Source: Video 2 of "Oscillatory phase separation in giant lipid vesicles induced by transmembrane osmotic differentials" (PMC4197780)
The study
The authors make giant unilamellar vesicles (synthetic, cell-free, about 5–50 µm across) from lipid mixtures that can be uniform or split into two liquid phases, load them with sugar or another solute, dilute the outside medium with water, and follow the membrane by fluorescence microscopy. Water crosses the membrane readily; the solutes cross it poorly.

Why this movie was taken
It is the main time-lapse of a group of vesicles under a net osmotic differential. The vesicles are POPC:sphingomyelin:cholesterol (1:1:1), contain 1 M sucrose and sit in deionized water at room temperature. The membrane carries 0.5% Rho-DPPE (shown in magenta), a lipid dye that prefers the liquid-disordered phase, so brighter membrane means more of that phase and dimmer membrane means liquid-ordered phase. Wide-field fluorescence, single panel, bottom view of vesicles settled on the coverslip. The printed clock runs from 00:00 to 06:34, apparently min:s. Scale bar 10 µm.

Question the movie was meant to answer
How is the dye distributed over the membrane of each vesicle in a hypotonic bath, and does this, or the vesicle's size or shape, change with time?

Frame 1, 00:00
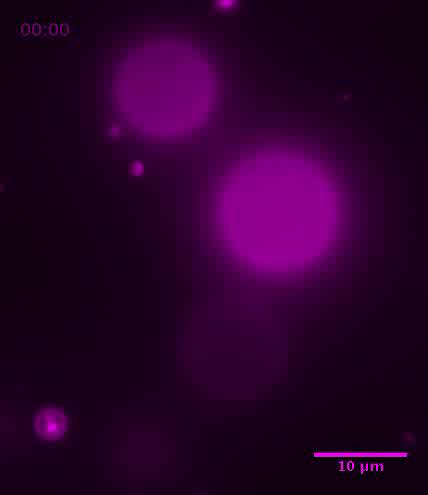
These are cell-free membrane sacs: a bilayer of POPC, sphingomyelin and cholesterol enclosing 1 M sucrose, with no proteins, channels or cytoskeleton to regulate volume. Sphingomyelin and cholesterol can pack into a liquid-ordered phase, leaving a POPC-rich disordered phase that Rho-DPPE prefers, so the dye would reveal any phase separation large enough to resolve.

In deionized water, the bath draws on a difference of roughly 2.5 MPa. Water enters while sucrose stays, so each vesicle should swell, smooth out its spare area and then stretch. A bilayer tolerates only a few percent of area strain, and by Laplace's law a vesicle this size can balance only kilopascals. It therefore cannot reach equilibrium by tension alone; something must release solute or pressure. The movie asks whether that stress also reorganizes the lipids.

At this moment the two large vesicles, about 11 and 13 µm across, are round, as expected for inflated membranes, and Rho-DPPE is even across each, with no resolved domains. Domains below the optical limit, or blurred by wide-field light, remain possible. Their unequal brightness, and the much fainter neighbours, may reflect focus, dye content or lamellarity rather than phase. A roughly 3.5 µm vesicle has a bright spot, probably enclosed or attached membrane. One frame cannot show whether swelling is under way.

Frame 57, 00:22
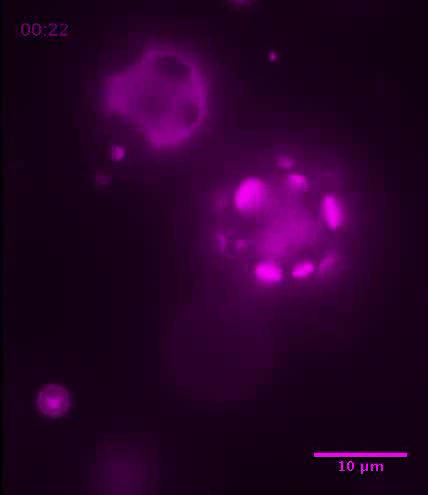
Both large vesicles have separated into two liquid phases. Rho-DPPE stayed even through 00:07, fine mottling spread over both membranes by 00:11, distinct patches formed by 00:14, and fewer, larger domains remain by 00:22. Many small domains appearing almost together suggest that the whole bilayer crossed its miscibility limit. They then coarsened, as expected when fluid domains collide and merge, shortening the costly phase boundary.

The larger vesicle has bright disordered islands in dim ordered membrane, while its neighbour has dim ordered islands in a brighter disordered background. The two probably differ somewhat in lipid composition. The neighbour's notched outline is probably dim ordered domains at its edge rather than dents.

Water influx probably raised membrane tension, suppressing undulations and favouring demixing. No diameter change is clear, but a few percent of stretch could hide in the blurred edges. Light-driven lipid oxidation can also cause demixing and isn't excluded; reversal under continued illumination would argue against it.

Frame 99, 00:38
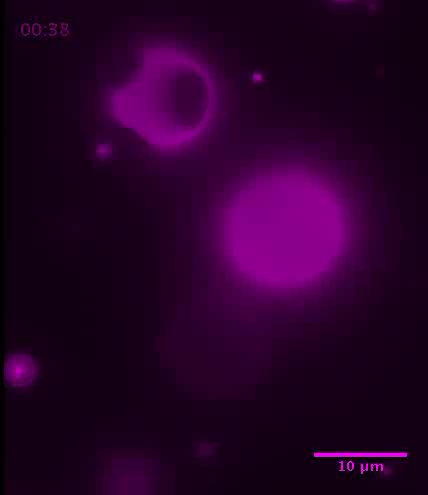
The larger vesicle has remixed and gone slack. Its disordered islands kept merging until about 00:30, then blurred. By 00:34 Rho-DPPE had spread over the whole membrane, leaving only faint unevenness, and it is even by 00:36. Coarsening took many seconds, while remixing took about three or four. Lipids diffusing at a few µm²/s could erase micrometre-sized domains that fast once the two phases become miscible again.

The vesicle's shape changed too. It was round before demixing, but now it is oval, about 8% longer than wide, although the dye is even and so no dim domain is hiding part of the rim. A membrane under tension is pulled round, so an oval outline means the vesicle has gained slack. The likely trigger is sudden tension loss: the stretched bilayer probably opened a brief pore, expelled some sucrose solution, relaxed and resealed. No pore is visible, and the mean diameter, still roughly 13 µm, shows no clear drop, so the volume lost is unknown.

The neighbour stays demixed, its ordered domains gathering into a larger one. A bath-wide temperature change is therefore unlikely, and each vesicle seems to follow its own tension history. Reversal under continued illumination argues against lipid oxidation as the main cause. If water still flows in, the vesicle should round up and the domains should return.

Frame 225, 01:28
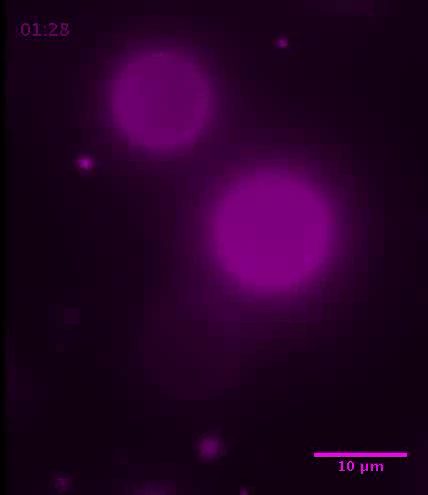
The smaller vesicle has now remixed too, while the larger one has become round again. The smaller stayed phase-separated through 01:20, with a few large ordered domains, one facing us and others at the rim, which shifted around the membrane. Between 01:20 and 01:27 their edges blurred and they faded. By 01:28 Rho-DPPE is nearly even and the outline is a complete circle, so the notches were dye-poor ordered membrane, not dents. The dye is now dimmer than in the former disordered phase, as expected if it spread into the once-ordered area, though some bleaching probably contributes.

Its demixed state lasted over a minute, against roughly 20 s in its larger neighbour. A second, independently timed reversal fits each vesicle releasing its own tension, and further weakens oxidation as the cause. No pore is resolved, so release through a pore remains inference.

The larger vesicle has stayed evenly labelled, so the predicted return of domains has not been seen. Its shape did recover: about 8% out of round at 00:38, it was about 5% by 00:50, 2–3% around 01:00 and close to circular by 01:15. That is what water refilling a slack vesicle would do. Its membrane may now be smooth without yet being stretched enough to demix.

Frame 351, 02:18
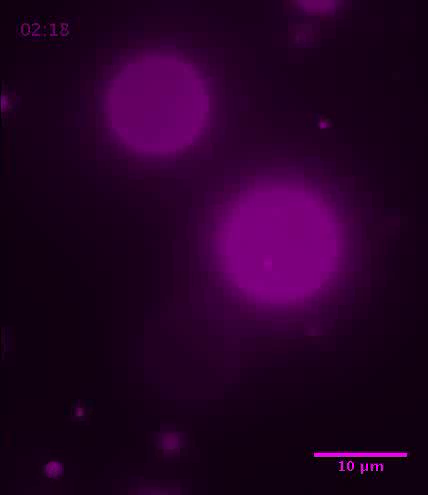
Both large vesicles stay in a single mixed phase: Rho-DPPE is even across each and their outlines remain round, with no mottling or patches at any sampled time. Sampling was about every 8 s, so another episode like the larger vesicle's 20 s one should have been caught. The small spot that comes and goes on the larger vesicle is probably attached or enclosed membrane, since it neither multiplies nor coarsens.

If pores released the tension, the membranes are probably now refilling, with water taking up slack before they can stretch. The smaller vesicle looks perhaps 2–4% wider, which would fit, but focus could produce this too.

The long pause is informative. At typical bilayer water permeabilities, a full 1 M difference should restore tension within seconds. Much of the sucrose may therefore have escaped earlier, or a leak may persist. Brightness holds nearly steady, so the smaller vesicle's earlier dimming was probably mostly dye spreading rather than bleaching.

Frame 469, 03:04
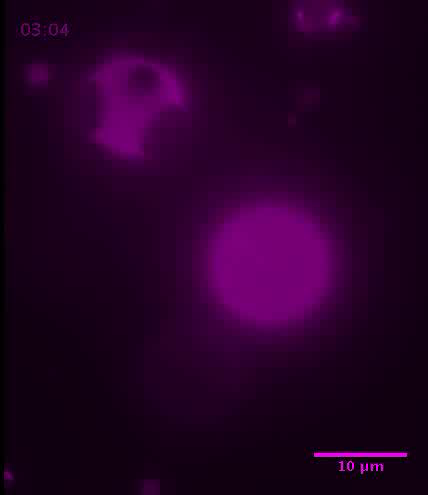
The smaller vesicle has demixed a second time, completing one full cycle of mixed and separated states. Rho-DPPE stayed even through 02:38. By 02:41 many small dye-poor ordered domains scalloped its rim, and by 03:04 they had gathered into a few, including a roughly 3 µm disc facing us and a larger one at the edge. As before, ordered islands sit in a brighter disordered background, so the lipid composition is probably little changed.

The return is what a resealed, refilling vesicle predicts: water takes up the slack, tension rises, and the bilayer crosses its miscibility limit again. It weakens the idea of a persistent leak or complete sucrose loss. The roughly 70 s mixed period suggests a reduced gradient or slow refilling. The vesicle was about 2% wider late in that period than early, in the right direction but close to the measuring limit, so the tension itself remains inferred.

The larger vesicle stays mixed, so the cycles are not synchronized. Two other vesicles support this by changing in opposite directions. A small drifting neighbour carried one bright disordered cap until 02:44, then became even from 02:45 onward, so it probably remixed just as the smaller vesicle was demixing. A vesicle at the field's edge became patchy from about 02:50–02:55, probably demixing too, though it is only partly in view.

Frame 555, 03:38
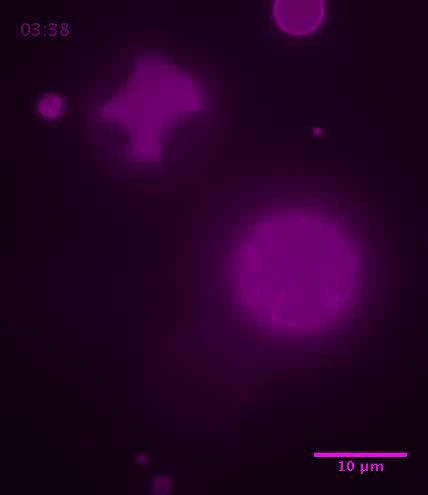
Each vesicle is still cycling on its own schedule. The vesicle at the field's edge was patchy at 03:04. By 03:10 Rho-DPPE was even across its visible part, and by 03:15 its rim was continuous, so it had remixed while its neighbour stayed demixed. That supports vesicle-by-vesicle tension release, though no pore or shrinkage is resolved and sharper focus helps reveal the rim.

The smaller vesicle remains phase-separated, nearly a minute into its second episode. Its ordered domains moved around the fluid membrane: the disc facing us slid to the edge, leaving disordered membrane as a star between several large, rounded ordered domains. Faint continuations of the circle at 03:15 again suggest dim membrane rather than dents. With few domains left, further mergers are slow.

The larger vesicle stayed even through 03:33 but shows faint mottling and brighter flecks by 03:38. This may be its long-delayed second demixing, about three minutes after remixing. A small neighbour is also speckled; distinct, growing domains are needed to confirm either.

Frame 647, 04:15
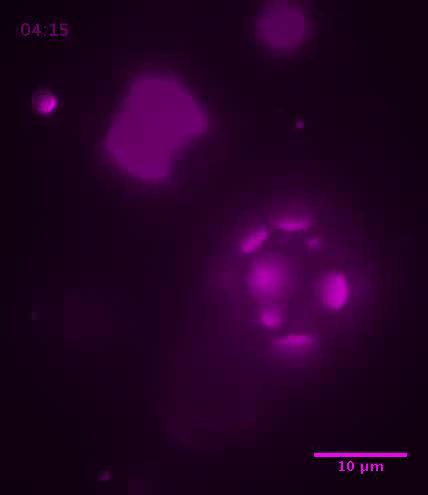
The larger vesicle has demixed a second time, confirming that the 03:38 mottling was an early stage. By 03:44 fine Rho-DPPE-rich specks dotted its membrane. By 03:50 they had become about a dozen disordered islands, and mergers left roughly seven by 04:15. As in its first episode, bright islands sit in dim ordered membrane, so its lipid composition has probably changed little. This completes its cycle after about three minutes mixed and supports slow osmotic refilling over permanent leakage, though no diameter change is clear.

This episode has already lasted over 30 s, against about 20 s before. The smaller vesicle's second has passed 90 s, also outlasting its first. Slower episodes would fit a weaker gradient as sucrose escapes in bursts, because tension would take longer to reach the rupture limit.

In the smaller vesicle, a disordered strip that enclosed an ordered disc from 03:44 to 03:57 is gone by 04:03. A small neighbour's specks have gathered into one bright cap, indicating demixing there too; the vesicle at the field's edge stays even.

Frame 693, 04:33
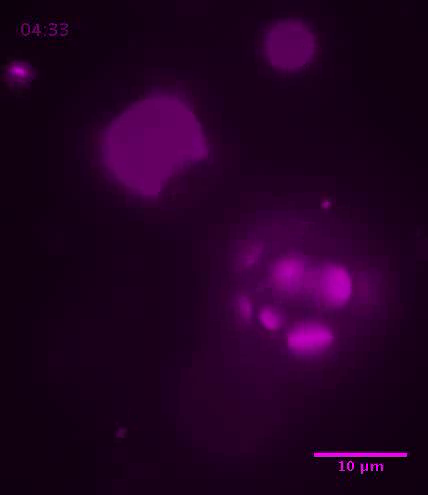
Both large vesicles remain demixed, so neither has yet released whatever stress holds its phases apart. In the larger vesicle, roughly seven Rho-DPPE-rich disordered islands persist and rearrange over the curved surface. The top rim island fades by 04:20 while another sharpens at the left rim by 04:27, and several others shift too. This looks more like the fluid membrane turning, or islands passing out of focus, than merging or dissolving. Coarsening has nearly stalled: two islands at the lower rim sit side by side without fusing, probably because few encounters occur and the surrounding ordered phase is viscous. This episode now approaches a minute, well past its first.

The smaller vesicle's outline has rounded until one large ordered domain dominates its rim. The other ordered domains may have merged with it or moved to the far side; no fusion was caught. The vesicle at the field's edge is now wholly in view, round, about 5 µm wide and evenly labelled, so it remains mixed. The small drifting neighbour still carries a bright patch that turns in and out of view, consistent with persistent demixing.

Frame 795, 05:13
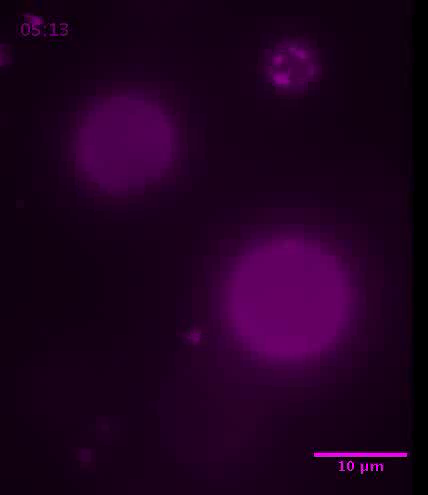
All three vesicles that can be followed are changing phase state within about half a minute, each at its own time. The larger vesicle coarsened to about five disordered islands, two at its edge merging near 04:38, and was still sharply demixed at 04:48. From 04:49 its islands blurred, by 04:53 Rho-DPPE was spread but still uneven, and by about 04:58 it was even: roughly 8 s, against three or four in its first remixing.

The smaller vesicle is remixing far more gradually. It still had one large ordered domain at 05:00. The boundary then softened, and at 05:13 the dye is nearly even and dimmer, as expected when it re-enters the once-ordered area, but the side where the domain lay is still flattened. That flat side may be remaining dye-poor membrane, real slack in a relaxed vesicle, or both. A slow fade suggests that tension fell gradually rather than all at once, though this is a guess.

Their second episodes lasted roughly 70 s and 140–150 s, against about 20 s and 70 s before. This lengthening fits a gradient that weakens with each probable pore-and-leak event, so tension builds more slowly. No pore is resolved.

The 5 µm vesicle went the other way, mottling at about 05:05 and showing distinct disordered islands by 05:13, about two minutes after remixing. Opposite transitions in one bath argue strongly against a shared temperature or illumination cause.

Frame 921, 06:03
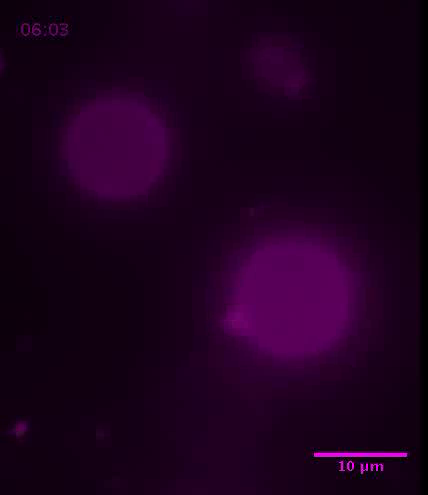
The smaller vesicle has finished remixing and then rounded and widened, as a refilling vesicle should. Its Rho-DPPE was even by about 05:16, yet it was still about 5% out of round at 05:22. It was close to circular by 05:45 and about 4–6% wider by 06:00. Its edge also became sharper, but blur tends to widen an outline rather than shrink it, so focus alone does not explain the growth. This is the clearest sign in the movie so far of water taking up slack while the lipids stay mixed. The larger vesicle also stays mixed, about a minute after its own remixing, but shows no comparable growth.

The 5 µm vesicle has gone through rapid coarsening. Its roughly five Rho-DPPE-rich disordered islands became two prominent ones by about 05:22, faster than in the larger vesicle, probably because domains on a small sphere travel less far before meeting. Further contact left one pair on opposite sides, still distinct at 05:38 and faintly present at 05:49. By 05:55 the face we see is nearly even, which could mean remixing. However, it is much dimmer than when the vesicle was last mixed, the vesicle is blurred, and one end is brighter again at 06:00–06:03. The islands have more likely turned or drifted out of focus, leaving mostly dim ordered membrane in view.

A small bright body stays against the larger vesicle without clear fusion.

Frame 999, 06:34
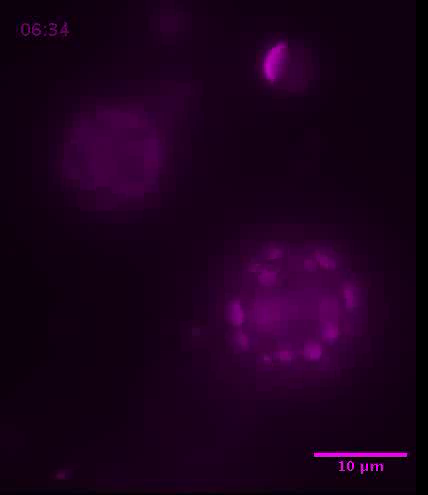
The larger vesicle has demixed a third time. Its Rho-DPPE was essentially even through 06:16, fine disordered specks appeared by 06:18–06:19, and they grew and merged into about a dozen islands by 06:34, again in dim ordered membrane. The smaller vesicle, round and widened beforehand, stayed even through about 06:29, then became mottled from 06:31 with an uneven rim by 06:34, probably the start of its third demixing.

For the smaller vesicle, demixing after swelling is the order expected if refilling restores tension, although tension itself and pores are not seen. The larger vesicle's mixed period was only about 80 s, against roughly three minutes before, while the smaller one's two mixed periods were alike, about 75 s each. A steadily weakening gradient therefore cannot alone set the timing. The amount of solution lost per release probably varies, leaving different amounts of slack to refill.

The 5 µm vesicle is demixed. A bright disordered patch lay at one end from 06:06–06:08, with a smaller speck beside it at 06:12–06:16, and by 06:34 a single sharp disordered cap faces dim ordered membrane. One cap opposite one dim face is the end point of coarsening, with the shortest phase boundary a sphere can carry.

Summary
These protein-free vesicles repeatedly switched between one mixed lipid phase and two separated phases. Water probably enters down the sucrose gradient, removes slack and raises tension, which favours demixing. A brief pore would then release solution, relax the membrane and let the lipids remix before it refills. The phase changes, and some of the slackening and rounding, are seen; tension, pores and leakage are inferred. Other work describes the same scheme: tension drives demixing at constant temperature, and transient pores release solution in steps (PMC10859933).

Both large vesicles were even at 00:00 and mottled by 00:11, and their domains then merged into fewer, larger ones. The larger vesicle remixed at about 00:31–00:35, demixed from about 03:38, remixed at 04:49–04:58, and demixed again from 06:18. The smaller one remixed at 01:20–01:27, demixed from about 02:40, remixed gradually from about 04:57 to 05:16, and was probably demixing again from 06:31. A 5 µm vesicle was patchy from about 02:55, even by 03:09, then demixed from about 05:05 and probably stayed so, ending with one disordered cap. Their different schedules argue against a shared temperature or illumination cause.

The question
Rho-DPPE distribution changes cyclically: it is even over the membrane, then gathers into disordered regions beside dim ordered membrane, then becomes even again. The movie answers this part clearly. For the larger vesicle, compare 00:00, 00:22, 01:28, 04:33, 05:00 and 06:34; for the smaller, 00:22, 01:28, 03:04, 03:38 and 05:22.

Shape and size are partly answered. The larger vesicle was round at the start, about 8% out of round just after its first remixing at 00:38, and close to circular again by about 01:15. The smaller one was still about 5% out of round at 05:22, just after its second remixing, round by 05:45 and about 4–6% wider by 06:00. This fits slackening followed by refilling. A shrinkage step at each remixing, and regular swelling in every cycle, are not resolved. The notched outlines at 03:38 and 04:33 are probably dim ordered domains, since the circle returns on remixing.

Companion movies help with the cause. A vesicle of the same lipids without an osmotic gradient stays evenly labelled while its outline undulates, although its solute is glycerol. In a hypotonic vesicle viewed at its equator, a large pore opens for about a frame at 01:12; its domains blur at once and are gone about two seconds later, and the outline narrows. This movie's bottom view shows no such pore.

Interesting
1. Neighbouring vesicles kept opposite arrangements across cycles: disordered islands in ordered membrane in the larger, ordered islands in disordered membrane in the smaller. This probably reflects different lipid ratios within one batch. I am confident of the pattern and moderately of the cause. Varying cholesterol or sphingomyelin, or measuring composition with ratiometric dyes, would test it.

2. Three remixings in the two large vesicles took roughly 3–8 s, whereas coarsening took tens of seconds; the smaller vesicle's second remixing took nearly 20 s. Fast remixing could mean sudden tension loss followed by lipid diffusion, and the slow one a gentler leak. I am fairly sure of the times, less of the cause. Faster imaging with a soluble dye that reports pores, and micropipette control of tension, would test it.

3. The larger vesicle's mixed periods fell from about three minutes to 80 s, the smaller one's stayed near 75 s, and both large vesicles' second demixed episodes lasted longer than their first. Variable solution loss per pore could set the slack to refill. With so few cycles, this is tentative. Tracking diameter and internal solute over many cycles, at several sucrose gradients and vesicle sizes, would test it.

